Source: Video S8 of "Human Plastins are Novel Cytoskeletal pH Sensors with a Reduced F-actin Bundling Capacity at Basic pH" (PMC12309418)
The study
Plastins are proteins that cross-link actin filaments into bundles. The authors ask whether human plastins respond to pH, using purified proteins and living Xenopus laevis XTC fibroblasts whose internal pH is set with nigericin buffers.

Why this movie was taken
It is one of a set comparing plastin 2 (PLS2) variants. The cell expresses mEmerald-tagged PLS2-S5D/H207K (green, left) and mCherry-β-actin (magenta, middle); the merge is on the right. S5D mimics phosphorylation at Ser5; H207K replaces histidine 207 with lysine, imitating the charge of a protonated histidine. Labels give the condition: first pre-clamp (internal pH about 7.4), later clamped at the printed pH values, ending at pH 8.0. According to the methods, images were taken every 1 min for 10 min before clamping, then for 25 min in each of two nigericin buffers. The printed clock appears to restart with each condition. Scale bar 20 µm.

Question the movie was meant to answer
Where is this PLS2 variant in the cell relative to actin, and does its distribution change or stay the same when internal pH is changed?

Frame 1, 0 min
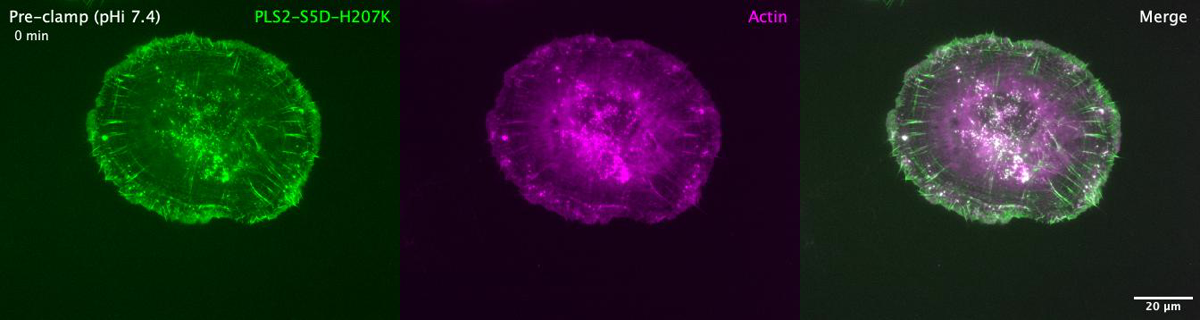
This fibroblast holds its flat, rounded shape with actin. Branched networks in the lamellipodium push against the membrane, while bundles stiffen protrusions and carry tension inward. Plastin 2 helps build such bundles: its two actin-binding domains can each grip a filament, and a calcium-sensing headpiece regulates them. In other work, Ser5 phosphorylation favours actin binding, which S5D mimics. H207K puts a fixed positive charge where a histidine could gain or lose a proton. If that residue is an important pH sensor, this variant should respond less when nigericin, a K⁺/H⁺ exchanger, brings internal pH to that of the buffer.

Before clamping, at about pH 7.4, the variant is already engaged with actin structures. PLS2 is enriched along the ruffled cell margin, in short spikes and in radial bundles running inward from it, most of which also carry actin. The margin and bundles are rich in PLS2 relative to β-actin, whereas the thicker region around the cell centre has more diffuse actin signal, probably including unpolymerised monomer. Both proteins also share many central puncta, perhaps endocytic actin patches or vesicle-associated actin, though aggregates of tagged protein are possible. This one frame gives the baseline distribution; it cannot show binding strength or turnover.

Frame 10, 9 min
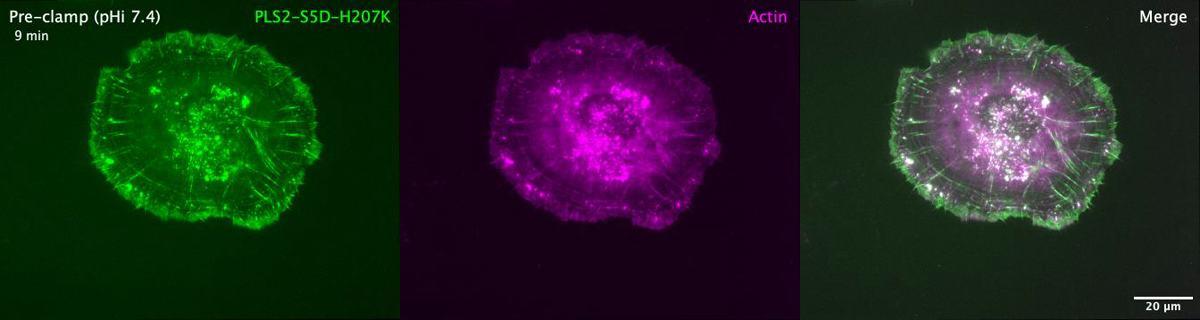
The cell keeps remodelling its actin at resting pH while the overall plastin distribution holds. Lamellipodia advance and withdraw locally: the lower margin indents into a deep notch by 6 min that has largely filled by 9 min, and small lobes push out elsewhere, with little net spreading. PLS2 stays enriched along this shifting edge, so it probably keeps rebinding as the network assembles and disassembles beneath the membrane.

The radial bundles are steadier. Several keep their positions for all 9 min, and an inner set becomes more prominent, converging toward the cell centre. Anchorage at adhesions and myosin tension could explain this, though neither is labelled.

The central puncta regroup from a scattered band into denser clusters around the darker central region, still carrying both proteins. Their mobility argues against fixed deposits and suits vesicle-associated actin, but transported aggregates remain possible. Later pH effects must exceed this spontaneous remodelling.

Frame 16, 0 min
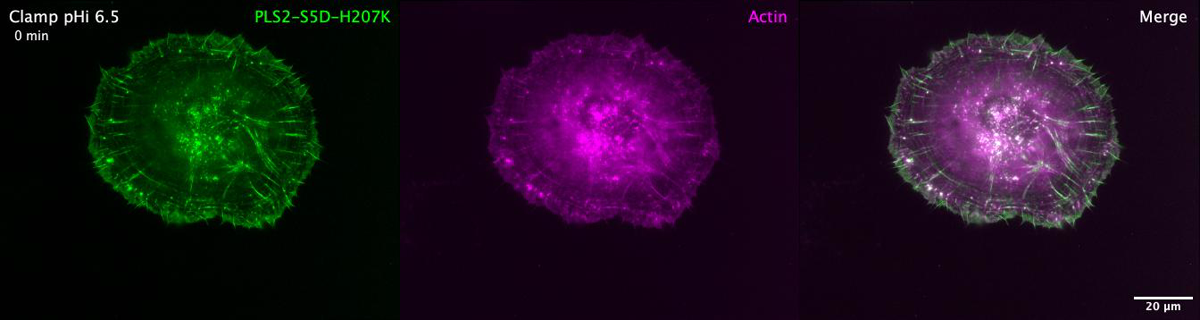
As the cell enters the pH 6.5 clamp, its broad protrusions thin while its bundles persist. The ruffled PLS2-rich lamellipodial band narrows into a sharper margin with pointed spikes, yet the cell keeps nearly the same spread area. Many radial bundles hold their positions and still carry PLS2 and actin, so the variant has not visibly left them. Lower pH may slow branched-network assembly. In other work more alkaline pH frees cofilin from membrane phosphoinositides and raises its activity (PMC3865727), so acid should limit filament turnover and leave bundles at the edge more exposed.

The central puncta also become sparser by about a third, and several outlying clusters disappear, more than they regrouped before clamping. That suits dynamic actin structures better than stable aggregates. However, nigericin buffer is usually potassium-rich, so ionic stress or the buffer exchange itself could contribute. Five blank frames already labelled pH 6.5 precede this image, so the cell has probably met the buffer some minutes earlier, although the gap is not timed and internal pH may not have settled. The darker surroundings probably reflect the new medium, so sharper bundles alone do not show tighter PLS2 binding.

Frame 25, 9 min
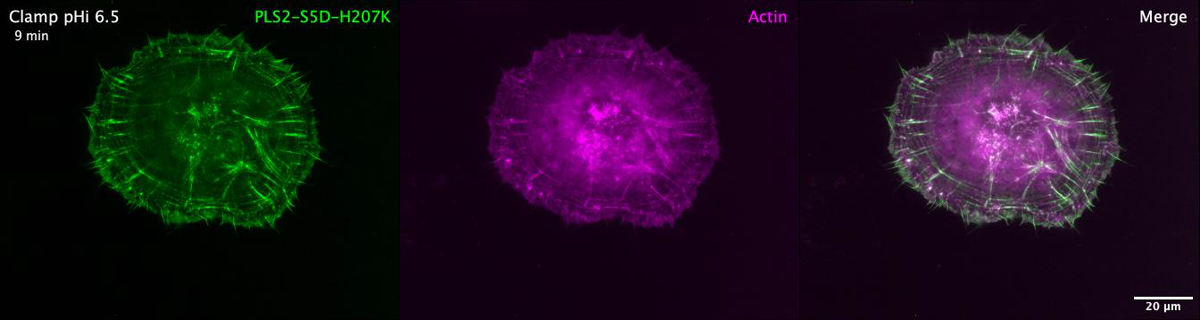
At pH 6.5 the cell shifts its PLS2 from puncta and a diffuse pool towards long actin bundles, while its outline almost stops moving. The central PLS2 puncta keep fading, losing about a third of their combined signal in the first 3 min and about half by 9 min. Many actin puncta weaken too, so these structures are probably disassembling rather than just losing plastin. This fast-then-slow course would fit internal pH settling, though pH is not measured here.

Diffuse central PLS2 also falls by nearly a fifth while diffuse actin barely changes, so plastin is leaving the haze rather than the cell thinning there. The inner bundles, including a star-like node, become more continuous and stand out more. Fine arcs parallel to the margin also appear, and spikes at the edge grow longer. Total PLS2 signal stays level, so photobleaching is not the explanation. PLS2 released from puncta and haze may join bundles, or bundles may accumulate because acid-inhibited cofilin severs them less.

The margin barely advances or retracts, unlike before clamping, suggesting slowed lamellipodial turnover. S5D/H207K clearly stays on bundles at low pH, but without the other variants its retention cannot be credited to H207K.

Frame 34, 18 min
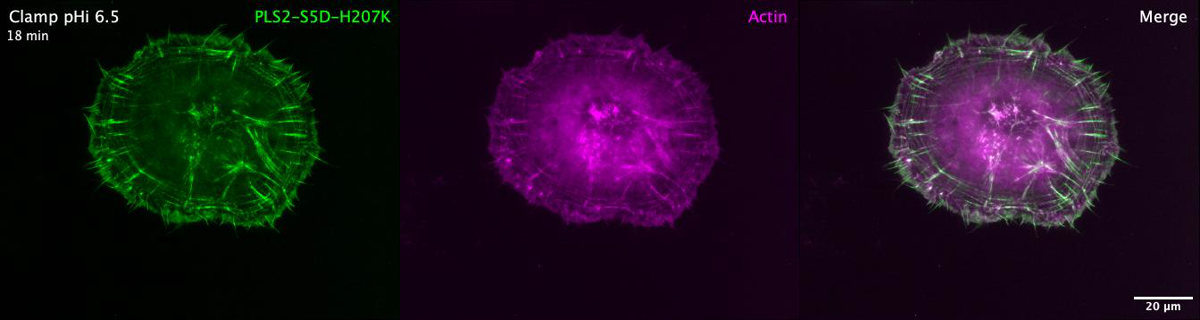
The cell has settled into a near-steady state at pH 6.5, with PLS2 still held on its bundles. The radial bundles, the thick inner bundles and the star-like node keep their positions and PLS2 enrichment through 18 min, and the margin keeps almost the same outline and spikes. The fast phase of the response is therefore over, as expected if internal pH has equilibrated.

Only slow changes continue. The remaining PLS2 puncta dim a little further, and diffuse central PLS2 falls by another tenth while diffuse actin stays level, so plastin is probably still passing from the soluble pool to bundles. A fine, curved PLS2 strand beside the darker central region stands out more clearly. Since it was already present in the first minutes of this clamp, it is more likely an existing bundle exposed as nearby puncta fade than a new one.

Persistent bundles do not mean immobile plastin. In Vero-cell focal adhesions, plastin 2 recovers about 89% within 20 s of photobleaching (PMC2821400), so rapid exchange is plausible here too. The stillness probably reflects slowed actin turnover, although nigericin stress or reduced ATP could also contribute. Restored edge motion at pH 8.0 would favour a reversible pH effect.

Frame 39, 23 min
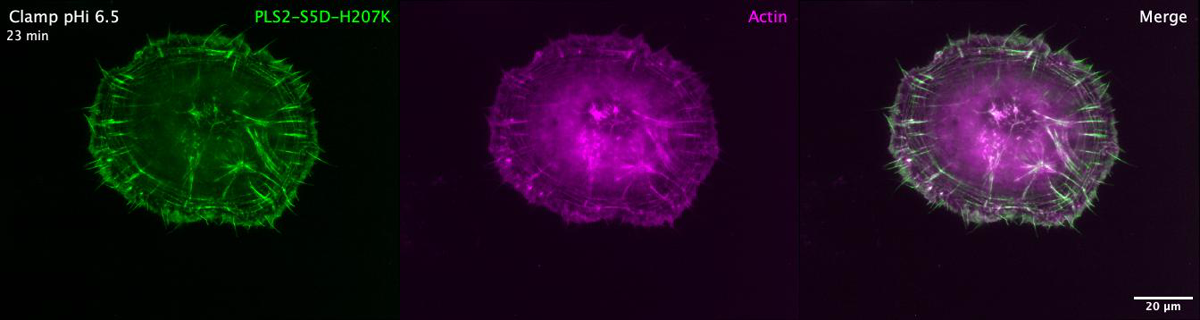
The cell did not visibly change over these last minutes at pH 6.5: PLS2 stays on the same spikes, radial bundles and star-like node, and the margin keeps its outline. The variant's distribution has therefore reached a plateau, which gives a stable reference for the pH 8.0 step.

The arcs running parallel to the margin also hold their positions where they cross the radial bundles. In other spreading fibroblasts such arcs usually move inward, driven by actin flow and myosin contraction, so their stillness suggests that flow has slowed along with edge assembly. Strong crosslinking by plastin could help lock this network, but low ATP or weakened myosin activity would look similar.

The remaining central actin clusters persist with little PLS2 relative to actin, whereas the peripheral bundles are PLS2-rich. At low pH, S5D/H207K thus favours particular actin structures, probably bundled filaments, rather than simply following total actin.

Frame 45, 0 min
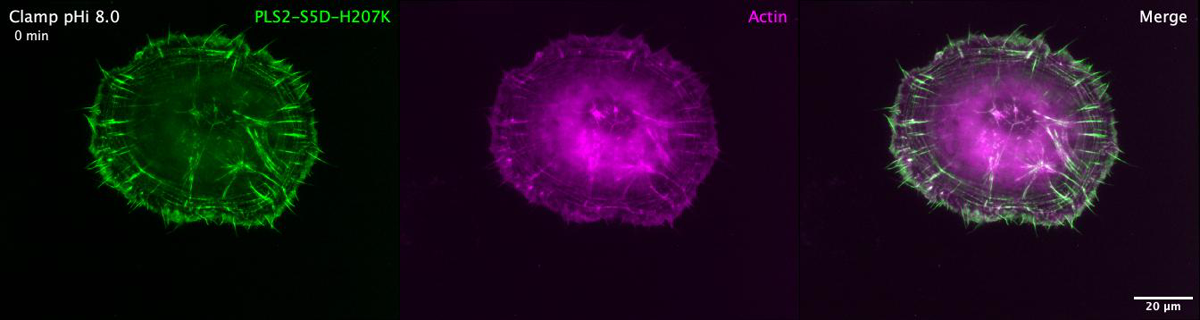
As the pH 8.0 clamp begins, the cell keeps its bundle network and PLS2 stays on it. The spikes, radial bundles, parallel arcs and star-like node hold their places, with no obvious new lamellipodium. PLS2 on the bundles is about a tenth brighter than at the end of pH 6.5, which probably includes mEmerald brightening as acid quenching is relieved. S5D/H207K has therefore not left its bundles at this first image. Blank frames labelled pH 8.0 come before it, so the buffer has probably acted for some minutes, but internal pH may still be rising.

The clearer change is in central actin: its diffuse signal strengthens by more than a tenth around the darker central region, while the puncta below that region blur into it and the clusters inside shrink slightly. PLS2 haze there scarcely changes. Actin contrast on the bundles slips by roughly a tenth. Renewed cofilin activity at higher pH could be releasing monomer, since in other work alkalinisation raises cofilin activity (PMC3865727). Cell thickening or swelling after the buffer exchange could also concentrate the central signal. The still-sharp peripheral bundles argue against general filament disassembly and against a focus shift as the whole explanation.

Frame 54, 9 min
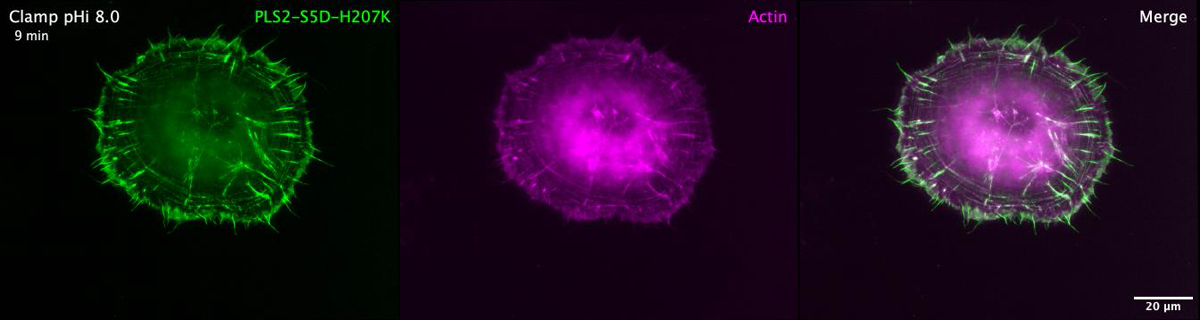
The cell contracts as a whole at pH 8.0, yet keeps PLS2-S5D/H207K on its bundles. Around the entire perimeter the margin withdraws by roughly 1 µm in 9 min, and the cell loses about 5% of its spread area. The radial bundles and parallel arcs travel inward with it, by a similar distance. This network had been almost motionless at pH 6.5, so it is under renewed tension or has lost grip on its adhesions; myosin and adhesions are not labelled, so the cause is a guess.

PLS2 contrast on the bundles, followed as they move, falls only slightly, and actin contrast is also nearly constant, so the bundles are moving rather than dissolving. Diffuse PLS2 in the cell centre rises by about a third, more than diffuse actin, which gains about 14%. Thickening of the contracting cell would raise both, so the excess suggests that some PLS2 is being released, perhaps from the vanishing margin, although mEmerald brightening could contribute. There is no large-scale loss from bundles.

PLS2-rich spikes project farther mainly because the margin withdraws past them while most tips stay in place, as retraction fibres do. Broad lamellipodia do not return.

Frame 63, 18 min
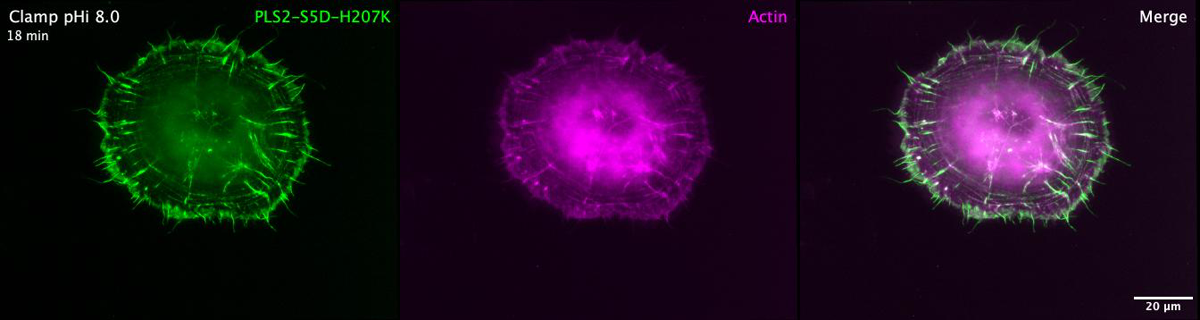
The cell goes on contracting through 18 min at pH 8.0, more slowly, with PLS2-S5D/H207K still on its bundles. The margin withdraws by a further 0.5–0.8 µm and the spread area shrinks by about another 4%, while radial bundles and arcs keep moving inward with almost unchanged PLS2 contrast. One inner bundle running from the star-like node toward the margin, straight at 9 min, bends into a wave by about 15–18 min. A bundle that buckles is being compressed, so the surrounding network or membrane is probably shortening around it rather than this bundle pulling. Another long inner bundle loses PLS2 contrast. Spikes lengthen as the margin leaves their tips behind, and lamellipodia are not rebuilt.

Diffuse central PLS2 and actin both still rise, by about a tenth and a twentieth, so redistribution or thickening has slowed but not stopped. With no large-scale release from bundles after this long, slow pH equilibration becomes a less likely reason for retention.

A compact PLS2 punctum also appears between the darker central region and the node at about 11 min and brightens through 18 min. Actin shows no matching rise there, though its signal is close to saturation, so a plastin-rich aggregate or vesicle is as likely as a reforming actin patch.

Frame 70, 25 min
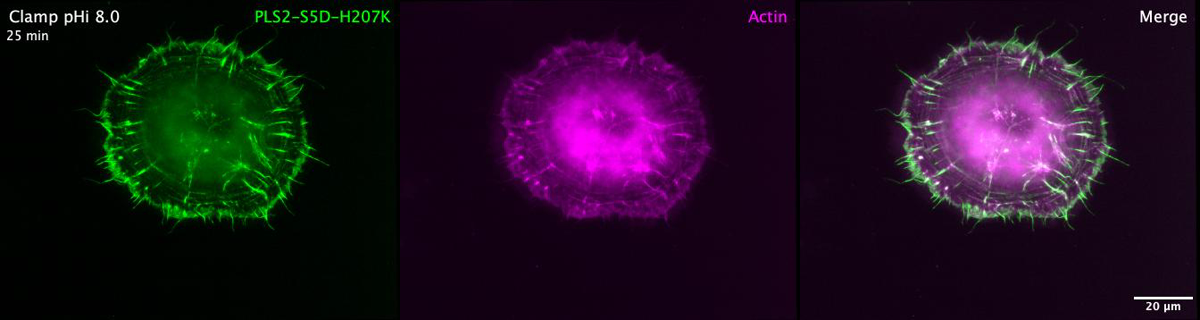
The cell's contraction slows over the last 7 min at pH 8.0 but does not stop. Its PLS2-marked outline withdraws by another 0.4 µm and loses about 2% more area. The bundles have by now moved inward by nearly 3 µm since the step, and the inner bundle near the node stays buckled. PLS2-S5D/H207K remains on the marginal spikes, radial bundles and star-like node, and the margin does not rebuild broad lamellipodia. The variant's main association with bundled actin therefore persists from pH 7.4 through 6.5 to 8.0, while its diffuse pool and central puncta changed more.

This fits a fixed charge at residue 207 uncoupling binding from pH. The study's matching S5D recording supports that reading: in that cell PLS2 contrast on bundles drops by more than half at pH 8.0 while the actin bundles largely remain. One cell of each variant is still thin evidence, and bundle persistence does not exclude rapid exchange of individual molecules.

The compact PLS2 punctum near the node also persists, drifting only about 1 µm. Endocytic actin patches last about 20 s in fission yeast (PMC6977972), so a single patch is unlikely; a longer-lived focus or aggregate fits better. The fine curved strand beside the darker central region survives at pH 8.0, so its maintenance does not require acidity.

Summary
The fibroblast balances a dynamic actin edge against longer-lived bundles that plastin 2 helps crosslink. At resting pH (0–9 min), lamellipodia advanced and withdrew while PLS2-S5D/H207K stayed enriched along the edge, in spikes and radial bundles, and in puncta shared with actin. By the first image of the pH 6.5 clamp, the lamellipodial band had narrowed into a spiky margin and the edge had almost stopped moving. Central PLS2 puncta faded, by about half in 9 min, and diffuse PLS2 fell while diffuse actin did not. Inner bundles and parallel arcs became clearer and held through 23 min. Slowed actin turnover, perhaps through acid-inhibited cofilin, probably explains this stillness.

At pH 8.0 the whole cell contracted, fastest at first and still slowly at 25 min. It lost roughly a tenth of its spread area, bundles and arcs moved inward by nearly 3 µm, and one inner bundle buckled. Most spike tips stayed in place, so the spikes lengthened as the margin withdrew. Diffuse central actin rose by about a quarter and diffuse PLS2 by more than half. PLS2 stayed on the bundles, and lamellipodia did not return.

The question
PLS2-S5D/H207K sits mainly on bundled actin at the margin, in spikes and in radial bundles, and is relatively sparse where diffuse central actin is strong. This main association persists across pH 7.4, 6.5 and 8.0. Followed as they moved, peripheral bundles lost only about a tenth of their PLS2 contrast during pH 8.0. The distribution is not wholly fixed: puncta and haze declined at pH 6.5, and haze rose again at pH 8.0, more than thickening alone would explain by the actin signal.

The matching recordings sharpen this. In the S5D cell and the wild-type PLS2 cell, bundles lose well over half of their PLS2 contrast at pH 8.0 and the central haze grows, although many actin bundles remain. The S5D/H207Y cell shows mostly diffuse PLS2 throughout. The difference fits H207 as a pH sensor that the lysine holds in its protonated-like state. It rests on one cell per variant, without a measured internal pH.

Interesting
Puncta and haze lose PLS2 at pH 6.5 as bundles stand out more. Released plastin may join bundles; the loss is clear, the transfer uncertain. Photoactivating PLS2 in the centre, with an endocytic marker, would test it.

Edge motion stalls at pH 6.5 and lamellipodia do not recover at pH 8.0. The cells expressing the other three variants stall too, so this belongs to the clamp rather than to H207K. Lasting nigericin, potassium or ATP stress could be responsible, rather than pH alone. Reversing the pH order, a pH 7.4 clamp and an ATP sensor would separate these.

This cell contracts at pH 8.0 more than the others, which lost between almost none and a few per cent of their area. Bundles that keep their plastin might transmit tension better, but a single cell could simply be less well attached. The buckled bundle shows local compression, not which structure pulls. More cells, myosin inhibition and adhesion markers would help.

The long PLS2-rich spikes behave like retraction fibres, since most tips stay put as the margin withdraws. They look actin-poor by β-actin signal, perhaps because mCherry-actin incorporates poorly there. Phalloidin staining and adhesion and filopodial-tip markers would test this.

